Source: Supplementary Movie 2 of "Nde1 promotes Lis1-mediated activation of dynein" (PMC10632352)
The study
The authors mix purified proteins in vitro and use single-molecule TIRF imaging to test how two regulators, human Lis1 and Nde1, affect the assembly and movement of mammalian dynein along microtubules.

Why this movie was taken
It uses a mutant human dynein (mtDyn) that cannot adopt the autoinhibited "phi" conformation, mixed with pig dynactin and the mouse adaptor BicDR1 (together, mtDDR). There are no cells. Bright spots are fluorescent BicDR1 (mNeonGreen according to the movie description); the other proteins are unlabelled, and the microtubules fixed to the glass are unlabelled and so not directly seen. Four panels, left to right: 0 Lis1, 0 Nde1; 100 nM Lis1, 0 Nde1; 100 nM Lis1, 20 nM Nde1; 100 nM Lis1, 2000 nM Nde1. The paper's text gives different concentrations for this experiment, and whether the labels refer to the assembly mix before dilution is not stated. The printed clock runs from 0 to 99.8 s, about 0.2 s per frame. Scale bar 20 µm.

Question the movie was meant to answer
Does adding Lis1, or Lis1 with different amounts of Nde1, change how often complexes of this mutant dynein move along microtubules?

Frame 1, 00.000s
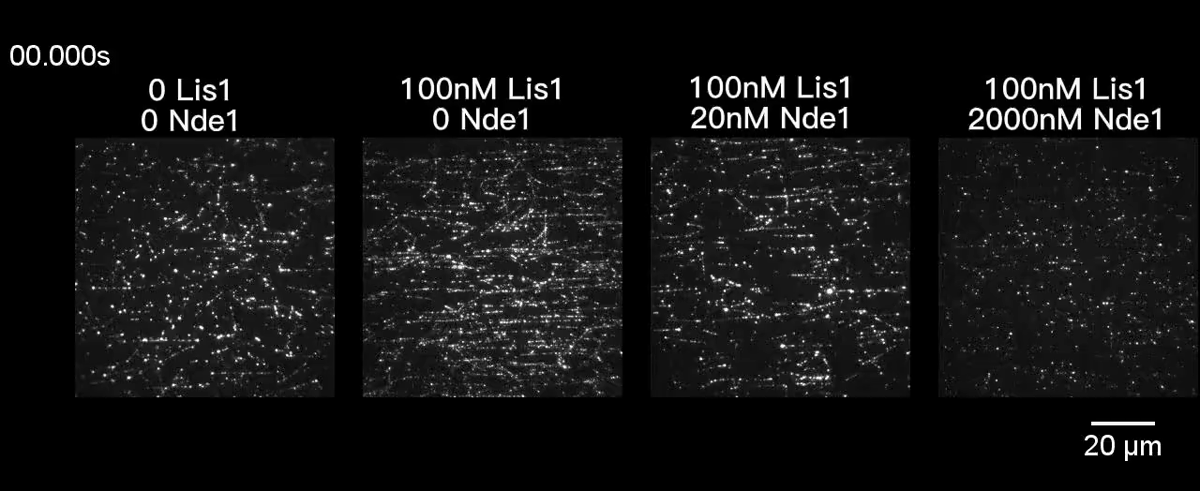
Dynein is a minus-end-directed motor that walks well only after joining dynactin and an adaptor, here BicDR1, which in other work recruits two dyneins per dynactin (cited in PMC6056235). Wild-type dynein can fold into the autoinhibited phi state, and Lis1, which binds the motor domain, is thought to favour the open form and so promote assembly. Nde1 binds both Lis1 and the dynein intermediate chain; it can bring Lis1 to dynein, but its chain site overlaps that of dynactin's p150 subunit. Because mtDyn cannot form phi, any effect of Lis1 or Nde1 here must involve something beyond unlocking phi; Lis1 has been reported to help such an open mutant assemble, perhaps by also binding p150 (PMC7615804).

BicDR1 already occupies the microtubules to different degrees. Without regulators, its spots form some short rows among many scattered ones. With Lis1 alone, they crowd into long rows that trace out the unseen microtubules. With 20 nM Nde1, rows are sparser, much as without regulators. With 2000 nM, spots are dimmer and somewhat fewer, about 450 against 590 without regulators, and only faint rows show.

One frame cannot separate walking complexes from stuck ones. Isolated spots may be BicDR1 on the glass, and microtubule density may differ between panels, so frequency of movement remains untested.

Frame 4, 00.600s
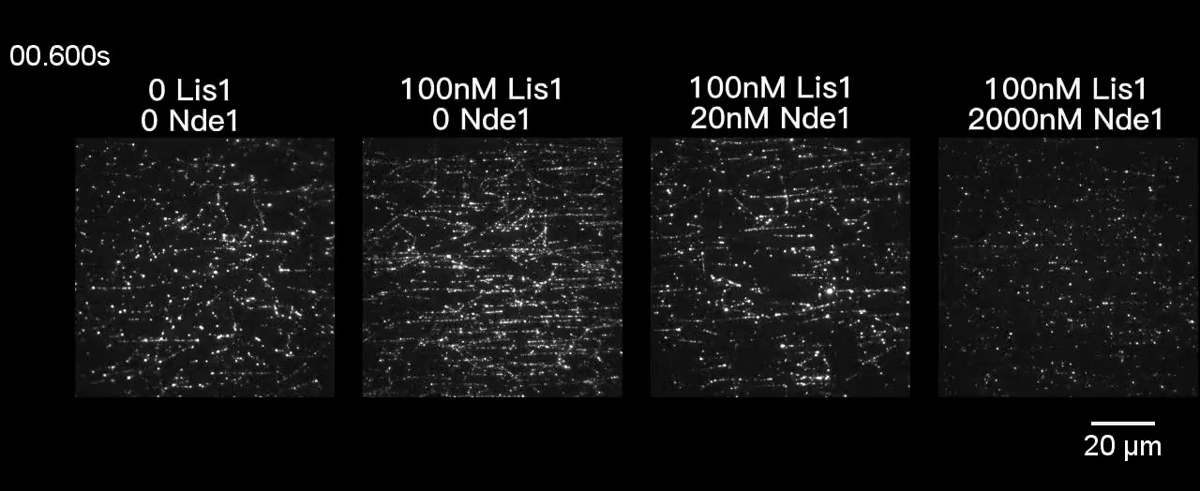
Most BicDR1 spots hold their places over this 0.6 s in all four mixtures, including the bright spots and rows without regulators, so no run or landing can be called with confidence. Free BicDR1 would diffuse too fast to stay as a sharp spot, so these molecules are held by microtubules or, for isolated ones, perhaps by glass.

This does not show that the motors are idle. In other work, dynein-dynactin-BicDR1 moves at roughly 1 µm/s, so a walking complex would advance only about half a micrometre or slightly more here, close to the optical blur and hard to follow within crowded rows. The persistent bright spots could be stuck complexes, slow ones, or adaptor without an active motor.

The ranking of bound BicDR1 also persists, highest with Lis1 alone and lowest with 2000 nM Nde1, so it was not momentary flicker. It still reports occupancy rather than frequency of movement.

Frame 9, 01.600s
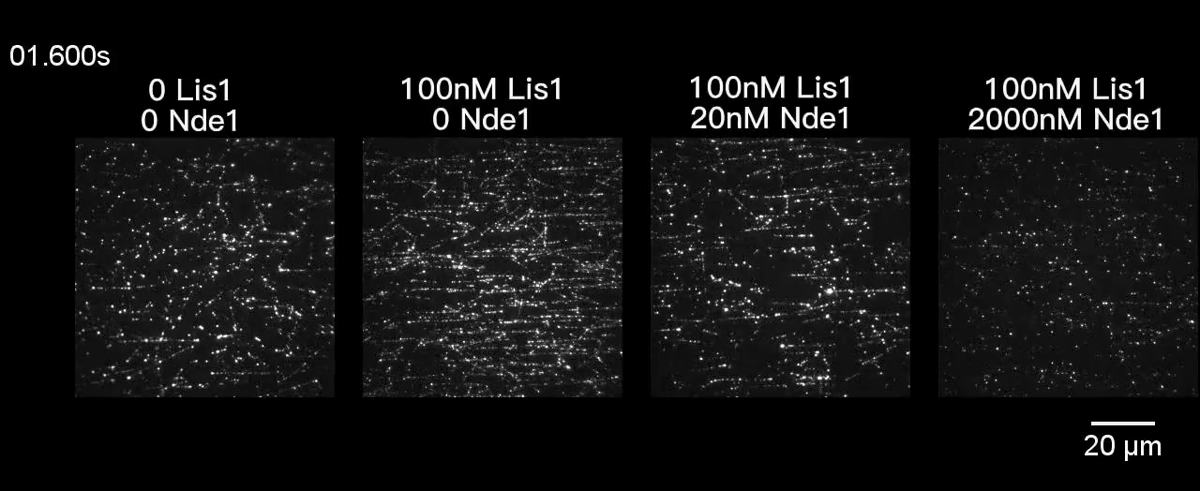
A minority of BicDR1 complexes are now displaced in all four mixtures, as expected if some are walking. By 1.6 s, about a tenth of the spots that can be followed with Lis1 alone have moved more than half a micrometre, against 8% with either dose of Nde1 and 4% without regulators, while most spots in every mixture hold still. With Lis1 alone the fine spacing within rows therefore changes although the rows stay put: the tracks are fixed and part of their cargo is redistributing along them. The displacements are still too short to tell a directed run from diffusion along the lattice.

The dim spots with 2000 nM Nde1 are not simply adaptor stuck to glass, because as large a share of them shifts as with 20 nM. The Lis1-only mixture has the most bound BicDR1, so it also shows the most moving spots in total. Spot numbers have not clearly risen or fallen in any mixture.

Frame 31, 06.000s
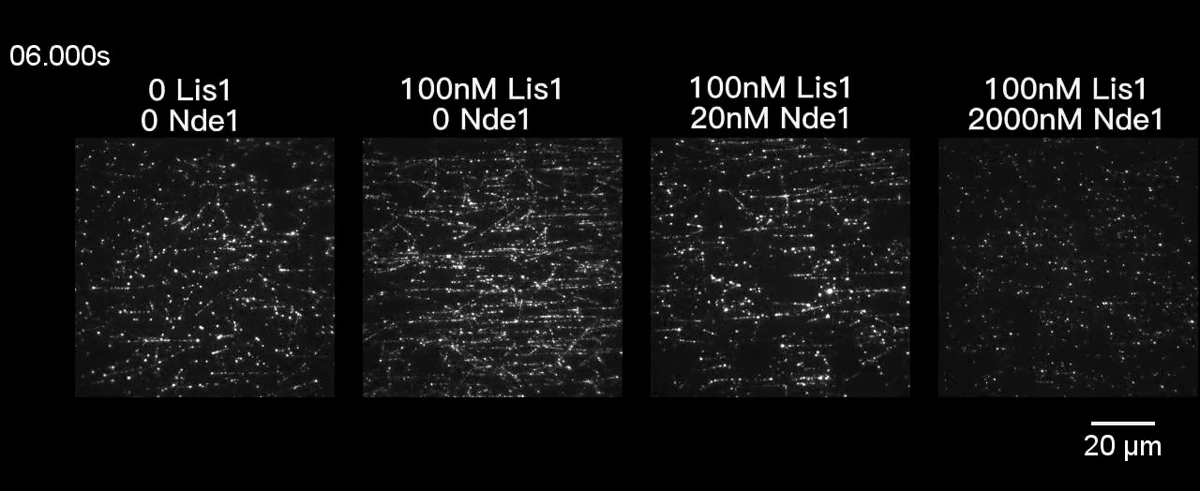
Dynein complexes are walking in all four mixtures. Over these 4.4 s, at least a fifth of the BicDR1 spots that can be followed with Lis1 alone move more than half a micrometre, about a sixth with 2000 nM Nde1, and nearly a tenth without regulators and with 20 nM. Followed along their rows, they trace sloping paths that run one way on a given track, as expected for motors heading to one minus end rather than diffusing. Most advance at about 0.1-0.4 µm/s, a few near 1 µm/s. With Lis1 alone the rows stay about equally full, so losses are roughly matched by replacements.

A second population does not move. Around four fifths of followed spots stay within a quarter of a micrometre in the other three mixtures, and three fifths with Lis1 alone. They may be paused, waiting at track ends, inactive, or stuck to the glass, so occupancy overstates motility.

With 2000 nM Nde1 the complexes are dim and their rows sparse, but many of those present are active.

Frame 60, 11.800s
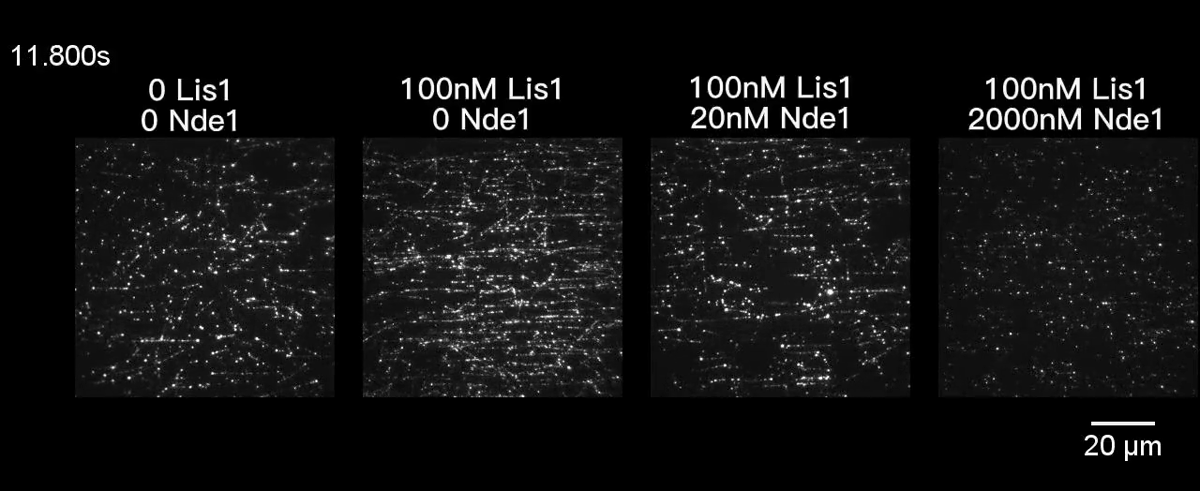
The mixtures stay close to steady state while individual complexes walk through them. With Lis1 alone, one bright complex that started along a long row a few seconds ago moves steadily at about half a micrometre per second among slower neighbours. With 2000 nM Nde1, a dim complex likewise travels several micrometres along an otherwise nearly empty track. About a fifth of followed spots move with Lis1 alone, 14% with 2000 nM, 10% with 20 nM and 7% without regulators, and no track clearly fills or empties.

The brightest spots mostly stay put. Several lie where a row ends, at the end toward which its complexes walk, so they are probably motors that have reached a minus end and remain there, while others sit at crossings. Overlapping tracks or aggregates could look the same for any one of them, and many dimmer fixed spots lie away from traffic, probably on the glass.

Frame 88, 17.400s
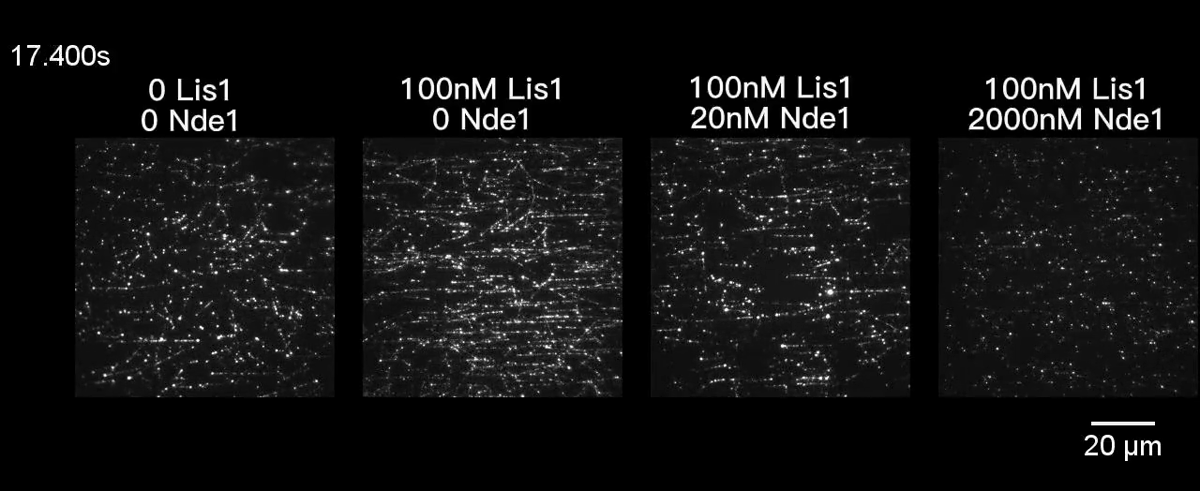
Walking complexes are reaching the ends of their tracks and staying there. In all mixtures, rows carry spots in one direction toward a bright fixed spot at one end, and runs that arrive there merge with it; with 2000 nM Nde1 one run of about 10 µm does so near 15 s. Accumulation of active dynein at microtubule minus ends is known from other reconstitutions (PMC6056235), so these fixed spots probably mark minus ends. With Lis1 alone, at least one such end spot brightens over the first 20 s, as continuing arrivals would cause.

Away from the ends the rows show no net filling or emptying. With Lis1 alone they stay full although their members keep advancing, so new complexes must be landing from solution. Without regulators, complexes also run along a long row at about half a micrometre per second, so mtDyn does not need Lis1 to walk.

Many other fixed spots lie no closer to traffic than chance would place them, and these are probably adaptor or inactive complexes on the glass.

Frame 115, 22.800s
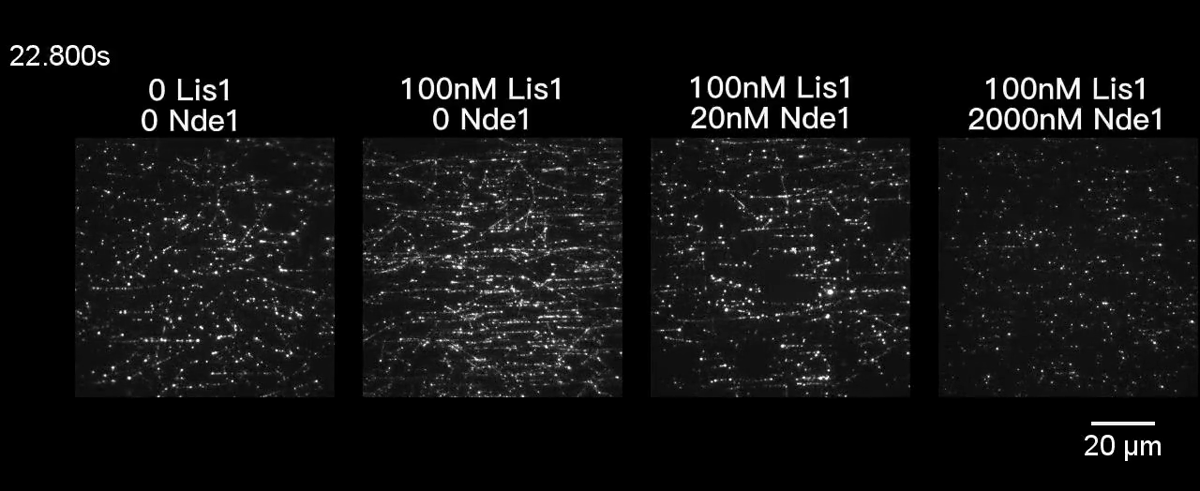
Directed traffic continues in all four mixtures with little net change in loading. With Lis1 alone, the bright complex on the long row keeps advancing past slower and stationary neighbours without being blocked, so crowding on that track is not a complete traffic jam. With 2000 nM Nde1, a complex that has crossed most of a sparsely used track at about 0.65 µm/s is nearing its end. Without regulators, a bright complex moves at about 0.4 µm/s along an oblique track.

The substantial walking without regulators fits a dynein that needs no help leaving phi. In other work, the related protein Ndel1 can inhibit assembly by competing with p150 and by holding Lis1 away from the motor (PMC10248797). Here the dim, sparse rows at 2000 nM could reflect such competition, but complexes that do assemble there plainly walk. Differences in microtubule density, which also set how many complexes a field can hold, remain an alternative.

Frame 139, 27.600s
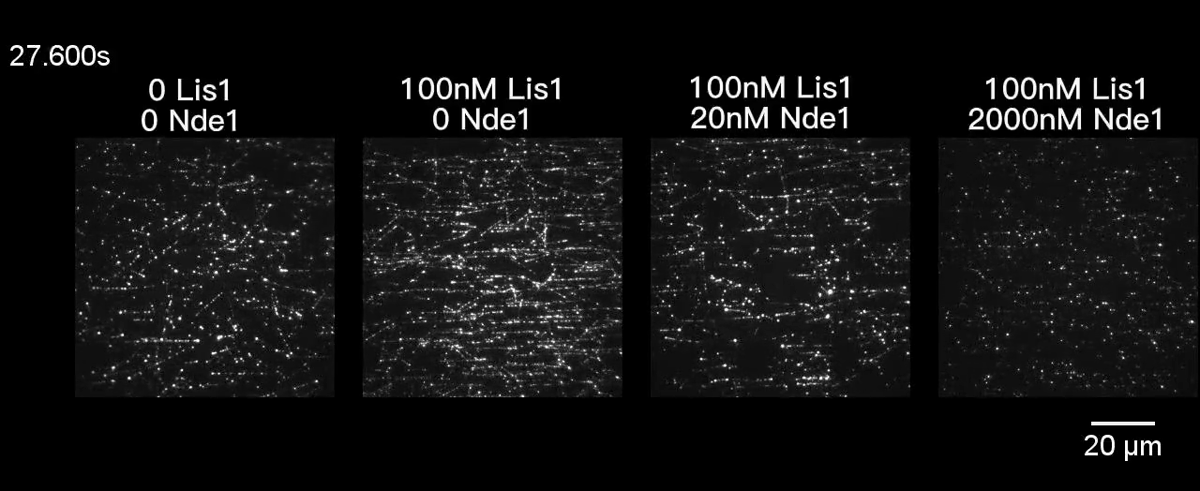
With Lis1 alone, BicDR1 complexes gather where two microtubules cross among the rows while traffic elsewhere stays near balance. Separate spots there merge into an almost continuous bent line by 27.6 s, and a short bent track beside it also becomes more fully outlined. Complexes can be seen streaming through this crossing toward one bright fixed end spot, so walking motors feed it and probably slow where the tracks meet. A segment settling closer to the glass could add to the brightening.

With 20 nM Nde1, a complex sets off at about 22 s at close to 1 µm/s toward a bright fixed spot at the end of its track. With 2000 nM, one complex finishes its run at a track end near 25 s, and another that had held still for more than 10 s starts walking at about 27 s. A spot that is fixed for many seconds can therefore be a paused, competent motor, and stillness alone does not mark a complex as dead.

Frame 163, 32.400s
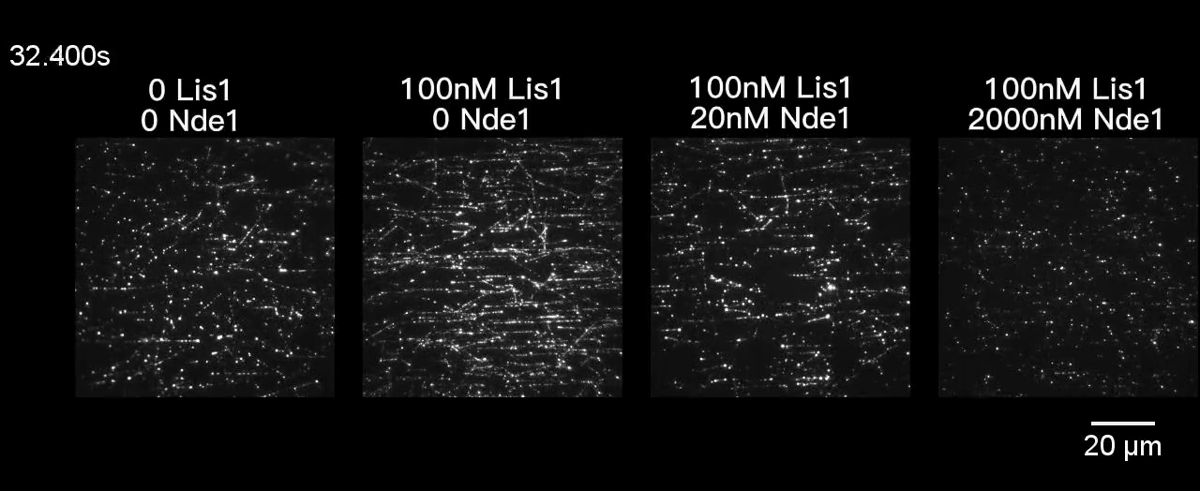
With Lis1 alone, the crowded bent line at the crossing begins to ease by 32.4 s, while complexes keep walking through it toward the fixed spot at the end of one arm. Departures now slightly exceed arrivals there, which fits a slow point on busy tracks rather than a permanent block. The oblique and curved tracks among the rows are outlined to differing degrees as single complexes pass along them; there is no common brightening, and so no burst of recruitment. The main rows stay in place and about as full.

With 20 nM Nde1, the fast complex reaches the bright spot at the end of its track at about 30 s after some 9 µm, and merges with it. With 2000 nM, the complex released from its pause keeps walking along a track that carries almost nothing else. Runs there are therefore easy to separate, because traffic is thin rather than absent.

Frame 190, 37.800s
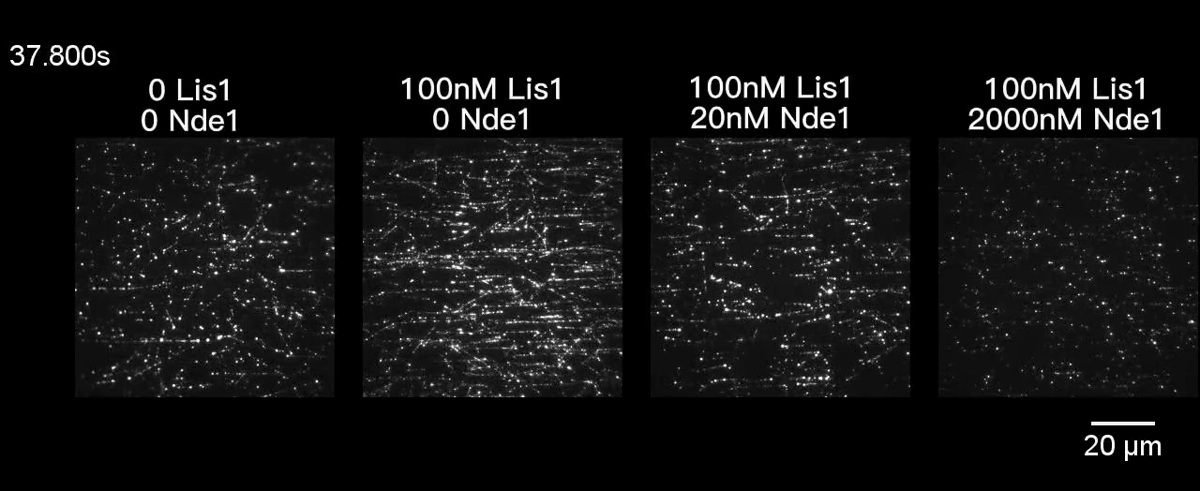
With Lis1 alone, local crowding of BicDR1 complexes at the crossing eases further while traffic elsewhere stays near balance. The bent line that was almost continuous at 27.6 s is thinner and more broken by 37.8 s. Because complexes walk through it in one direction, most of those gathered there probably moved on, though bleaching or a slight lift of the filament could also dim it. Meanwhile the bright complex on the long row keeps advancing steadily, now more than half-way to its end.

Without regulators, bright complexes also move along oblique tracks, confirming Lis1-independent walking by mtDyn. With 20 nM Nde1, single complexes run along otherwise modest rows. With 2000 nM, the complex that had paused completes a run of roughly 10 µm by about 38 s. The number of bound complexes differs between mixtures much more visibly than their ability to walk.

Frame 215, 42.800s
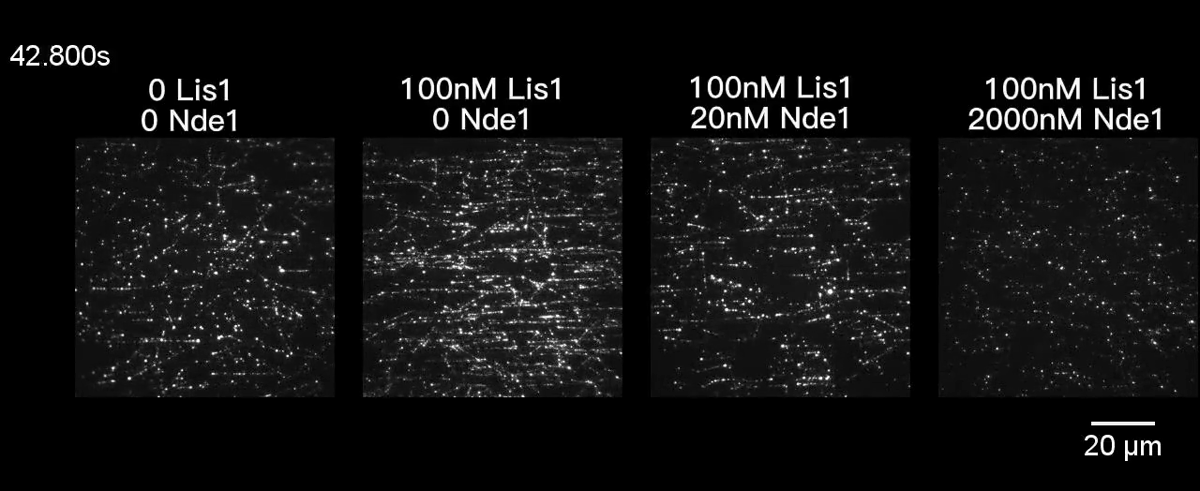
With Lis1 alone, a wave of walking complexes reloads the crossing. They enter along its lower arm at about 38-40 s, cover that arm at close to 1 µm/s and reach the vertex by about 42 s, so the arm is briefly drawn out as a line and the bent outline fills again. This is motors moving along a track that was already there. The crossing slows some of them, since bright spots linger at the vertex. Small changes in its outline may still mean that a filament flexes.

Without regulators and with 20 nM Nde1, complexes walk among persistent bright spots. With 2000 nM, a bright complex that had been sitting still sets off at about 38 s and walks at roughly half a micrometre per second, a second clear switch from pause to run in that mixture. Overall brightness is stable in every mixture, so bleaching does not explain their differences.

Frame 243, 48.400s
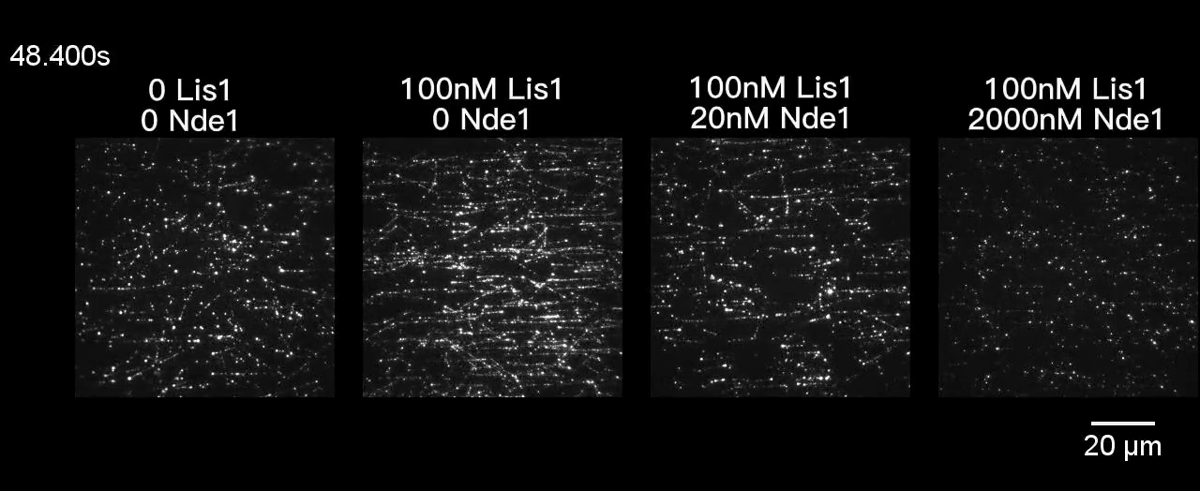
With Lis1 alone, one short, straight stretch in the lower rows stands out as a nearly continuous line. It has been densely loaded for many seconds and gains only about 5% over this interval, so this is a standing queue rather than a new one. Complexes enter it from both sides and slow as they meet, as expected if two microtubules of opposite polarity overlap there or end close together. Neighbouring rows keep their traffic, so the accumulation is local.

The bright complex on the long row is now close to its end after moving steadily for about 40 s. Without regulators, a bright complex that has barely moved since the start begins to walk at about 45 s. With 20 nM Nde1 a complex starts a run of nearly 1 µm/s at about the same time, and with 2000 nM another begins to move along its track. Active complexes are thus present in every mixture, and many of them alternate between pausing and walking.

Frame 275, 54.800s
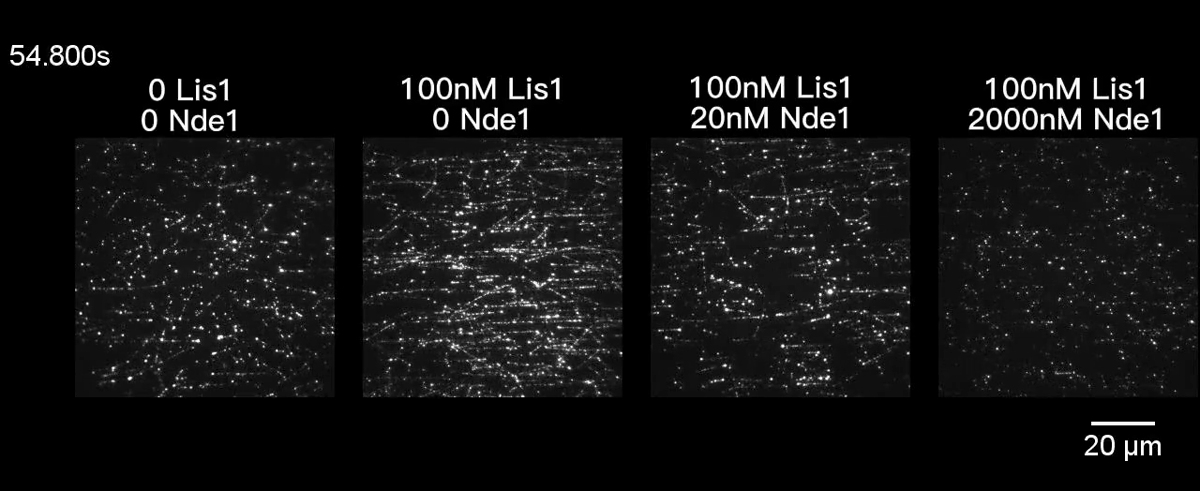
With Lis1 alone, a long run reaches its end. The bright complex that has walked more than 20 µm along one row, at just under 0.5 µm/s for about 50 s, arrives at the fixed spot at the row's end close to 54 s and joins it. That spot brightens, direct support for reading bright end spots as arrived motors. The dense straight stretch in the lower rows thins slightly but remains loaded. At the crossing, the left arm starts to thicken from about 52 s as more BicDR1 collects there.

Without regulators, the complex released at about 45 s keeps walking toward its track end. With 20 nM Nde1, a fast complex nears the end of its row. With 2000 nM, the complex that left its pause at 38 s completes a run of about 7 µm near 52 s. Rows with either dose of Nde1 remain less full than with Lis1 alone.

